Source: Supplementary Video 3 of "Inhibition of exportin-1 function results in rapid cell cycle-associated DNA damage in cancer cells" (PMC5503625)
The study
The authors treat cultured human cancer cells with selinexor, a small molecule that binds the nuclear export receptor exportin-1 and blocks export of its cargo proteins. They follow DNA double-strand damage, cell cycle stage and fate in single cells.

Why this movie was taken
It is an example from the live tracking of individual HT-1080 fibrosarcoma cells given 1 µM selinexor. Cells stably express mCherry-BP1-2 (red), a 53BP1 fragment that gathers into spots at double-strand breaks, and mAG-hGem(1/110) (green), present in S/G2-phase and absent in G1-phase. Single cropped panel, widefield fluorescence, 20X objective, one frame every 10 min. The printed clock runs from 04:00 to 47:20, read as hours:minutes. No scale bar is visible in the first and last frames; neighbouring cells are partly in view.

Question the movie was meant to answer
Do red spots appear in the tracked cell, when and in which cell cycle stage, and what happens to the cell during filming?

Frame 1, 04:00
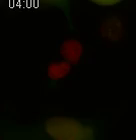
These HT-1080 fibrosarcoma cells carry two reporters that show cell cycle stage and DNA damage in each nucleus. The mAG-hGem fragment is destroyed while the ubiquitin ligase APC/C is active, from late mitosis through G1, and builds up once S phase begins. The mCherry-BP1-2 fragment spreads through an undamaged nucleus but binds modified histones around double-strand breaks, so it gathers into foci there. Normally exportin-1, with RanGTP, carries proteins bearing nuclear export signals out through the nuclear pores, including p53 and other growth regulators. Selinexor occupies its cargo-binding groove and traps such proteins in the nucleus; the experiment asks whether breaks then appear, at which stage, and what becomes of the cell.

Two adjacent central nuclei now appear to be in G1, since they contain mCherry-BP1-2 but almost no hGem. Their closeness and similar size and brightness suggest sisters of a recent division, though that division is not seen. Their mCherry-BP1-2 is fairly even, without distinct foci, so no large repair sites are evident; small ones could be missed at this resolution. Neighbours carrying both reporters are in S/G2, so the population is unsynchronised. One dim neighbour has a few faint specks, too weak to call damage foci.

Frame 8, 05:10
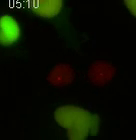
The two G1 cells are moving apart and their nuclei are swelling, as daughters do when they spread, decondense chromatin and import protein after mitosis. Their mCherry-BP1-2 dims as the nuclei enlarge, probably partly by dilution, and hGem stays almost absent, so neither has visibly entered S phase.

The left nucleus gains one small mCherry-BP1-2 focus: a weak spot settles in one place from about 04:20, is clear by 04:40 and keeps strengthening. The right nucleus shows only a faint central speck, which becomes fixed in place from about 04:30 and barely rises above the nuclear texture even by 05:10. The fragment is therefore gathering at a probable damage site in G1 in one cell, and perhaps starting to in the other. In other cells, incompletely replicated DNA carried through mitosis gives matching 53BP1 bodies in both daughters (PMC5751214); that would fit this pair if the right speck matures, but a fresh G1 break is possible. A focus does not show that selinexor caused it.

The neighbour below gains hGem relative to mCherry-BP1-2, consistent with progress through S phase, and a strongly hGem-positive S/G2 cell migrates nearby.

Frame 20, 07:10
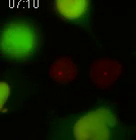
The two G1 cells still hold the damage they started with: each nucleus keeps a single mCherry-BP1-2 focus in roughly the same place for two more hours, and no further foci become distinct. Many simple G1 breaks are rejoined within an hour or two in other cells, so this persistence slightly favours inherited 53BP1 bodies, which can last until S phase, although a slowly repaired break remains possible. hGem stays almost absent, so APC/C is probably still active and neither cell has visibly begun S phase. The right nucleus has spread further.

The strongly hGem-positive neighbour probably enters mitosis between 06:50 and 07:10: a compact nuclear signal gives way to a large, round, dimmer one, as expected when the nuclear envelope opens and hGem fills a rounded cell. It was partly out of view and is now blurred, so identity and division are unconfirmed. If correct, selinexor does not block mitotic entry in every cell.

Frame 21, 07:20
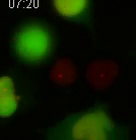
The hGem-rich neighbour is probably still in early mitosis, before anaphase. It stays round and now lies fully in view, with hGem spread evenly across it, no nuclear outline and no cleavage furrow. APC/C normally starts destroying geminin around the metaphase-anaphase transition, so the strong remaining hGem suggests that step has not been reached. Its blur fits a rounded cell standing above the focal plane, and its shift of about half a nuclear width toward the left G1 cell fits weak attachment. Rounding before death remains possible, since chromosomes are not labelled.

The two G1 cells each keep their single mCherry-BP1-2 focus and almost no hGem, so neither damage nor cycle stage visibly changes. An S/G2 cell coming into view at the left edge has a faint mCherry-BP1-2 spot in its lobed nucleus, perhaps a repair site, and a small labelled body alongside that could be a micronucleus.

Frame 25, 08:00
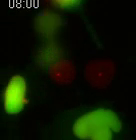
The hGem-rich rounded neighbour has very probably passed from metaphase into anaphase and divided. Its reporter dims gradually from about 07:40, then by 08:00 two similar, faint, rounded bodies joined by a narrower waist replace the single sphere. APC/C with Cdc20 normally begins marking geminin for destruction as it triggers sister chromatid separation, so this loss and the split fit mitotic exit with cytokinesis under way. This makes death after rounding unlikely. Rounding to splitting took roughly an hour, an ordinary mitotic length, so selinexor did not prevent this cell from dividing, although unlabelled chromosomes leave segregation errors untested.

The two G1 cells keep one mCherry-BP1-2 focus each and almost no hGem. The lower S/G2 neighbour, with its deeply lobed nucleus, gains hGem relative to mCherry-BP1-2, as in continued S/G2 progress. The left S/G2 nucleus becomes narrower and brighter, probably partly from folding or thickening as the cell moves; the small body stays beside it, strengthening the micronucleus reading.

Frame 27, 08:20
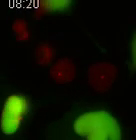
The hGem-rich neighbour has completed chromosome segregation into two daughter nuclei and is entering G1, confirming the division. By 08:10 two compact mCherry-BP1-2 nuclei sit within fading, cell-wide hGem, and by 08:20 hGem is almost gone. This order fits nuclear envelopes re-forming and importing the 53BP1 fragment while APC/C, now probably passing from Cdc20 to Cdh1, finishes destroying geminin. Concentration of the fragment in these nuclei suggests that nuclear import still works despite selinexor, which targets export.

Neither newborn nucleus shows a definite focus; uneven signal could be condensed chromatin or blur. The upper one looks bilobed, perhaps from ordinary reshaping or uneven segregation, which cannot be separated here. The pair's small size and similar brightness strengthen the sister reading of the central G1 cells.

Those central cells each keep one focus and no visible hGem. The left S/G2 cell migrates away and its small body travels with it, so the body probably belongs to that cell.

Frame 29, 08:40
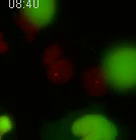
The newborn pair continues early G1 by separating: one daughter moves toward the left edge, while the other comes to rest against the left central G1 cell. Its residual hGem is now undetectable, as expected with APC/C still active, and neither daughter shows a definite mCherry-BP1-2 focus.

Two more hGem-rich cells move into view, from above and from the right. Both are round and evenly filled, with no nuclear outline, so they are possibly in mitosis before anaphase. Blurred S/G2 nuclei could look the same; falling hGem followed by splitting would decide it. The right one reaches the right central G1 nucleus, which shifts away and looks narrower, perhaps from pushing or overlap.

Both central G1 cells keep one focus and almost no hGem, so the damage sites survive this movement. The left S/G2 nucleus shows a rounded lobe on a narrow neck as its cell leaves, probably bending or constriction during migration. The small body is no longer distinct, so the micronucleus reading stays unproven.

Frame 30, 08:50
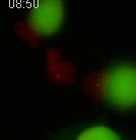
The two hGem-rich round cells beside the central pair have not begun leaving mitosis, if that is where they are. Each keeps strong, even hGem with no split or furrow, so APC/C has not visibly started clearing geminin. The right one slides about half its own width down along the right central G1 cell. Such mobility fits the weak adhesion of a rounded cell, as in the neighbour that divided earlier, but does not prove mitosis.

The right G1 nucleus now carries an hGem tint only along the side facing that cell. This is out-of-focus light from the neighbour, not S-phase entry, which would raise hGem throughout the nucleus. Both central cells keep their single mCherry-BP1-2 focus, so neither damage nor cycle stage has visibly changed.

The newborn daughter presses closer to the left G1 cell. Their nuclei now overlap in projection, but their summed mCherry-BP1-2 signal does not indicate fusion. A dim, irregular nucleus under the upper round cell has mCherry-BP1-2 without clear hGem of its own, probably another G1 cell.

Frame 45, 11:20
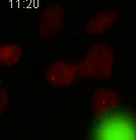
Both hGem-rich round cells have left mitosis, confirming the mitotic reading. By 09:20 each has split into two bodies with fading hGem, and by 09:40 compact mCherry-BP1-2 nuclei replace them with hGem gone, repeating the first division's sequence of APC/C destruction of geminin and nuclear reassembly. Three divisions under selinexor show that the drug does not stop G2 cells from completing mitosis, which agrees with earlier tracking of this cell line (PMC4585873).

The newborn nuclei that remain traceable then swell and dim as G1 begins. One daughter of the right cell probably becomes the large nucleus above the right central G1 cell; the other probably leaves at the right edge around 09:50. One daughter of the upper pair stays brighter and patchy, without definite foci. A daughter of the first division probably still overlaps the left central nucleus, making part of it look brighter.

The two central cells keep single foci nearly seven hours on, further favouring inherited 53BP1 bodies. Untreated HT-1080 cells spend about 4–6 hours in G1 (PMC4585873), so the continued absence of hGem suggests their S-phase entry is already late. The tint on the right nucleus is again spillover, now from a round hGem-rich cell arriving below, possibly mitotic.

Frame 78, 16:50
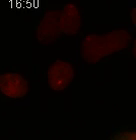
The left central cell is probably held in G1. Nearly 13 hours after filming began its hGem is still undetectable, against the 4–6 hour G1 of untreated HT-1080 cells (PMC4585873), and its mCherry-BP1-2 focus persists; it looks slightly elongated in some frames, but this does not last. HT-1080 cells have wild-type p53, so nuclear retention of p53 and other cargo could sustain the block, though neither is visible here. Several other hGem-negative nuclei also carry foci, so G1 damage is not confined to the central pair.

The round hGem-rich cell left mitosis abnormally. It stayed round from at least 11:20 to about 13:00, roughly twice as long as the first dividing cell was seen rounded. As its hGem fell, no clear separation into two sets appeared; one compact mass at 13:20 opened by 14:00 into two joined, ring-shaped mCherry-BP1-2 nuclei. Ring nuclei are a marker of chromosomal instability in other work (PMC10822581); cytokinesis probably failed too. From about 15:00 its hGem climbs, more than threefold by 16:30 while mCherry-BP1-2 dims modestly, so this cell is probably entering S phase despite the drug.

The right central cell keeps its focus until about 13:10, then becomes untraceable beneath this cell; the elongated nucleus with a peripheral focus entered separately.

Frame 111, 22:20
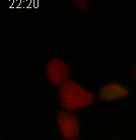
The central cell still shows no sign of entering S phase: more than 18 hours after filming began its hGem remains undetectable, so the G1 hold now looks sustained rather than a short delay. Its mCherry-BP1-2 focus stays single and compact through 22:00, far longer than most simple breaks take to repair in other cells. By 22:20 its nucleus, the upper one of a touching trio, shows only a diffuse patch. The fading takes just twenty minutes while a neighbour presses in, so a change of focal height is as likely as repair.

That neighbour, a larger, lobed G1 nucleus, has migrated against it carrying a small focus. Both nuclei show a spot at 22:00, so this is a separate damage site rather than the tracked focus moving across.

The patchy neighbour, now lowest of the three, carries a weak hGem tint that is not clearly rising. The joined ring-nucleus cell gained more hGem before leaving view, and a narrow nucleus arriving from the right carries modest hGem, as in early S phase. The apparent G1 hold therefore does not affect every cell.

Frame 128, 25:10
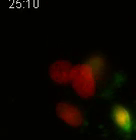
The central G1 cell has not repaired its tracked site. Its mCherry-BP1-2 focus, a diffuse patch at 22:20, sharpens again by 23:00–23:10, fades by 23:20, is clear from 23:50 to 24:20 and is faint once more by 25:10. Such repeated loss and return within tens of minutes, with the faint spells falling when neighbours crowd or overlap this nucleus, fits changing focal height better than cycles of repair and new breakage. The larger G1 neighbour keeps its own focus alongside, a separate damage site. Neither nucleus accumulates hGem, extending the central cell's G1 hold to about 21 hours. The patchy lower nucleus keeps only its weak tint, so it shows no clear advance into S phase.

The weakly hGem-positive cell that arrived from the right probably becomes the dim, blurred body following the larger nucleus from 22:50. It may have rounded or climbed above its neighbours; no division is visible.

Another cell, strongly positive for both reporters, enters with hGem displaced to one side of a compact nucleus and hGem-channel specks around it. Stress or early death with leakage and fragmentation is possible, but the specks could be autofluorescent debris and the cell remains intact.

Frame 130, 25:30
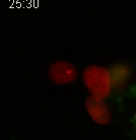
The central G1 cell still carries its unrepaired site. It has pulled clear of its larger neighbour, and its nucleus, now isolated and rounded, shows one sharp mCherry-BP1-2 focus near the edge that had faced that neighbour. This supports the earlier view that the dimming came from focal height and overlap, because a focus this strong now clearly belongs to this nucleus and sits close to where the faint patch lay. hGem remains undetectable after about 21.5 hours, so the apparent G1 hold continues.

Most of the separation happens in the last ten minutes, when all the neighbours shift the same way relative to this cell. In a crop probably centred on it, this suggests the tracked cell itself migrated away, so the damage and arrest have not stopped its motility. The larger nucleus, its own focus now weak, meets the lower nucleus, whose slight hGem tint has not clearly risen.

The strongly double-positive cell leaves view still intact at last sight, so its suspected death stays unresolved.

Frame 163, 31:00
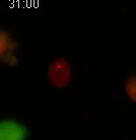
The tracked G1 cell keeps its damage site and its arrest while living alone. One mCherry-BP1-2 focus stays bright through 31:00, strongest around 27:30–28:00, and hGem remains undetectable about 27 hours after filming began. With no other nucleus touching it, overlap can no longer confuse the focus, and crowding is unlikely to be what keeps the cell in G1. Sustained p53-p21 signalling, from the lesion or from trapped export cargo, would fit but is not shown.

The nucleus rotates, carrying one persistent site: the focus sweeps through about half a turn between 27:20 and 28:20, then on in the same direction to about three quarters of a turn by 30:00, always roughly half a nuclear radius from the centre. Such a continuous path rules against repair followed by a new break elsewhere.

A strongly hGem-positive cell passes by, so S/G2 cells still exist this late. Two small, unequal hGem-positive bodies cross the field between 28:10 and 28:30, moving more than two nuclear diameters every ten minutes. That is too fast for crawling, so they are probably loose remnants of a dead cell. Another cell, positive in both channels and irregular, may be dying, but only its edge is visible.

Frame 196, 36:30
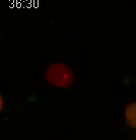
The tracked cell remains alive in its apparent G1 arrest, with the damage site unresolved. About 32.5 hours after filming began, hGem is still undetectable and one mCherry-BP1-2 focus persists with no lasting second site. The focus does weaken: its contrast falls by about 40% between 31:00 and 34:30–36:20 while the rest of the nucleus stays equally bright. Partial resolution of the site would do this, but so would a small change in its height, so repair is not established. The focus swings from the top of the nucleus through its right side to the lower right by 33:40, then partly back, turning with the nucleus as before. The smooth, intact nucleus keeps its size and shows no fragmentation or condensation that would suggest death.

A double-positive neighbour contracts by about 32:20 to a compact, bright mCherry-BP1-2 nucleus beside a weak hGem-channel cap, which could be its own cytoplasm or another cell. The compact nucleus is last seen at 34:10, and at 34:20 a larger oval nucleus carrying both reporters lies in its place. Two overlapping cells parting explains this more easily than respreading within ten minutes. No division is visible, and whether the compact cell died is unknown. Another double-positive cell comes into view on the opposite side by the end.

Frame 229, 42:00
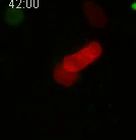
The tracked cell stays alive and in apparent G1 arrest, with hGem still undetectable 38 hours after filming began, but its damage site is now harder to follow. The mCherry-BP1-2 focus is clear at 36:30 and 37:20, diffuse at 38:20, compact again at 39:20 and visible at 40:30 and 41:30, a swing that again fits changing focal height. A weaker second spot appears near the nuclear edge from 36:50 to about 37:40 and turns with the first as the nucleus rotates, so it is probably a real second site, though it does not persist. By 42:00 no distinct focus remains, but a neighbour partly overlaps the nucleus, so repair cannot be claimed.

That neighbour arrived at about 39:00 with a bright, two-lobed, hGem-negative nucleus carrying several bright patches, possibly damage in G1. Its lobes bend and then stretch out as it moves. It could be one deformed nucleus or two, perhaps from failed cytokinesis; its origin is unseen.

The double-positive cell that had entered on the opposite side from the oval one keeps a smooth, almost perfectly round nucleus. Its hGem stays weak and flat for over four hours, so it shows no advance through S phase; at 41:40–41:50 the outline turns irregular with bright specks, perhaps early stress, and it leaves view. More small, drifting hGem-channel bodies cross the field, probably cell debris.

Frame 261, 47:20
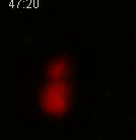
The tracked cell ends the film without a visible S phase or division, about 43 hours after filming began, and probably begins to round up and loosen its hold. hGem stays undetectable, consistent with a sustained G1 arrest. A sharp mCherry-BP1-2 focus returns from 42:40 to 43:20, so its absence at 42:00 did not show repair. After that only weak specks appear, so whether the site is finally repaired remains unknown.

The brighter G1 neighbour bends its nucleus around the tracked one, compacts by 43:50 around an intensely bright internal band, then appears rounded and two-lobed. Folding of one soft nucleus or overlap of two would both fit. From 44:10 it blurs while the tracked nucleus stays sharp, so it has lifted above the tracked cell rather than the whole field losing focus.

From about 43:50 the pair tumbles: the neighbour swings to a new side of the tracked nucleus every ten to twenty minutes, by up to two nuclear diameters in ten minutes, too fast for crawling and expected of rounded, weakly attached cells. The tracked nucleus is also slightly smaller and its mCherry-BP1-2 about 40% brighter than when it lived alone, as in shrinkage, though light from the neighbour adds to this. It is intact at 46:30, then blurs from 46:40, and both nuclei are out of focus by 47:20. Detachment at the start of death is the likeliest reading, but no fragmentation or loss of reporter is seen.

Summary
Selinexor blocks exportin-1, trapping cargo such as p53 in the nucleus. In these HT-1080 cells, mCherry-BP1-2 gathers at damaged DNA, while hGem accumulates from S phase until APC/C marks it for destruction in late mitosis. At 04:00 two adjacent, probably sister, nuclei lack both hGem and distinct foci; the left gains a clear focus by 04:40 and the right by about 05:20. Three hGem-rich neighbours divide, one around 08:00–08:20 and two by 09:20–09:40, losing hGem before compact daughter nuclei concentrate mCherry-BP1-2. Drug-treated cells can therefore still complete mitosis and rebuild nuclei. A fourth stays round about twice as long, leaves mitosis by 14:00 with joined, ring-shaped nuclei, and then re-accumulates hGem.

The left central cell remains hGem-negative for over 43 hours, consistent with sustained G1 arrest. Its focus persists through crowding, isolation (25:30) and rotation of the nucleus, with repeated fading that is probably focal and some weakening after 28:00. It is last sharp at 43:20. From about 43:50 the cell and a brighter neighbour tumble around each other like rounded, loosely attached cells, and by 47:20 both nuclei are blurred and still hGem-negative.

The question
The movie answers most of the question. A spot does appear in the tracked cell: none is distinct at 04:00, and one is clear by 04:40. Both frames lack nuclear hGem, placing it in G1, and 08:00, 11:20 and 25:30 show it persisting. The cell shows no S-phase entry or division over about 43 hours, against a G1 of about 4–6 hours in untreated HT-1080 cells (PMC4585873). Its fate is probably death: it ends rounded, loosened and out of focus, and the authors' legend for Supplementary Video 3, which this probably is by file order, describes death after prolonged G1. The pixels alone show the approach, not nuclear fragmentation or reporter loss, and final repair of the spot stays unresolved. Without an untreated control or the preceding cell cycle, the movie cannot show that selinexor caused the spot or the arrest.

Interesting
1. Both probable sisters gain a single focus within about 80 minutes. They may have inherited DNA left under-replicated by their mother, since 53BP1 bodies often form symmetrically in daughters, and such bodies can hold cells in G1 through p53 and p21 (PMC5751214). If the clock starts at drug addition, much of the mother's S phase may have preceded the drug, which would make selinexor a less likely cause. Confidence is moderate, because their division was not filmed. Tracking mothers with and without drug, and staining for FANCD2 in mitosis and 53BP1 in daughters, would test this.

2. Mitosis continues early, yet most later nuclei lack hGem. Earlier tracking of HT-1080 cells found the same: cells treated in S/G2 divide, then mostly die or arrest in the next G1 (PMC4585873). Confidence is moderate for the tracked cell and low for this crop's population, since cells enter and leave. EdU labelling, a p21 reporter, p53 loss and drug washout could separate arrest from slow cycling and identify its cause.

3. The cell with joined, ring-shaped nuclei starts gaining hGem within about two hours, while the normally divided daughters that can be followed stay low. Ring nuclei mark chromosomal instability in other work (PMC10822581). Failed segregation may let a doubled cell enter S phase past the G1 block, perhaps because exportin-1 also acts in mitosis. Confidence is low from one case. Filming labelled chromosomes, tubulin and membrane, with controls and a drug-resistant exportin-1 mutant, would test this.

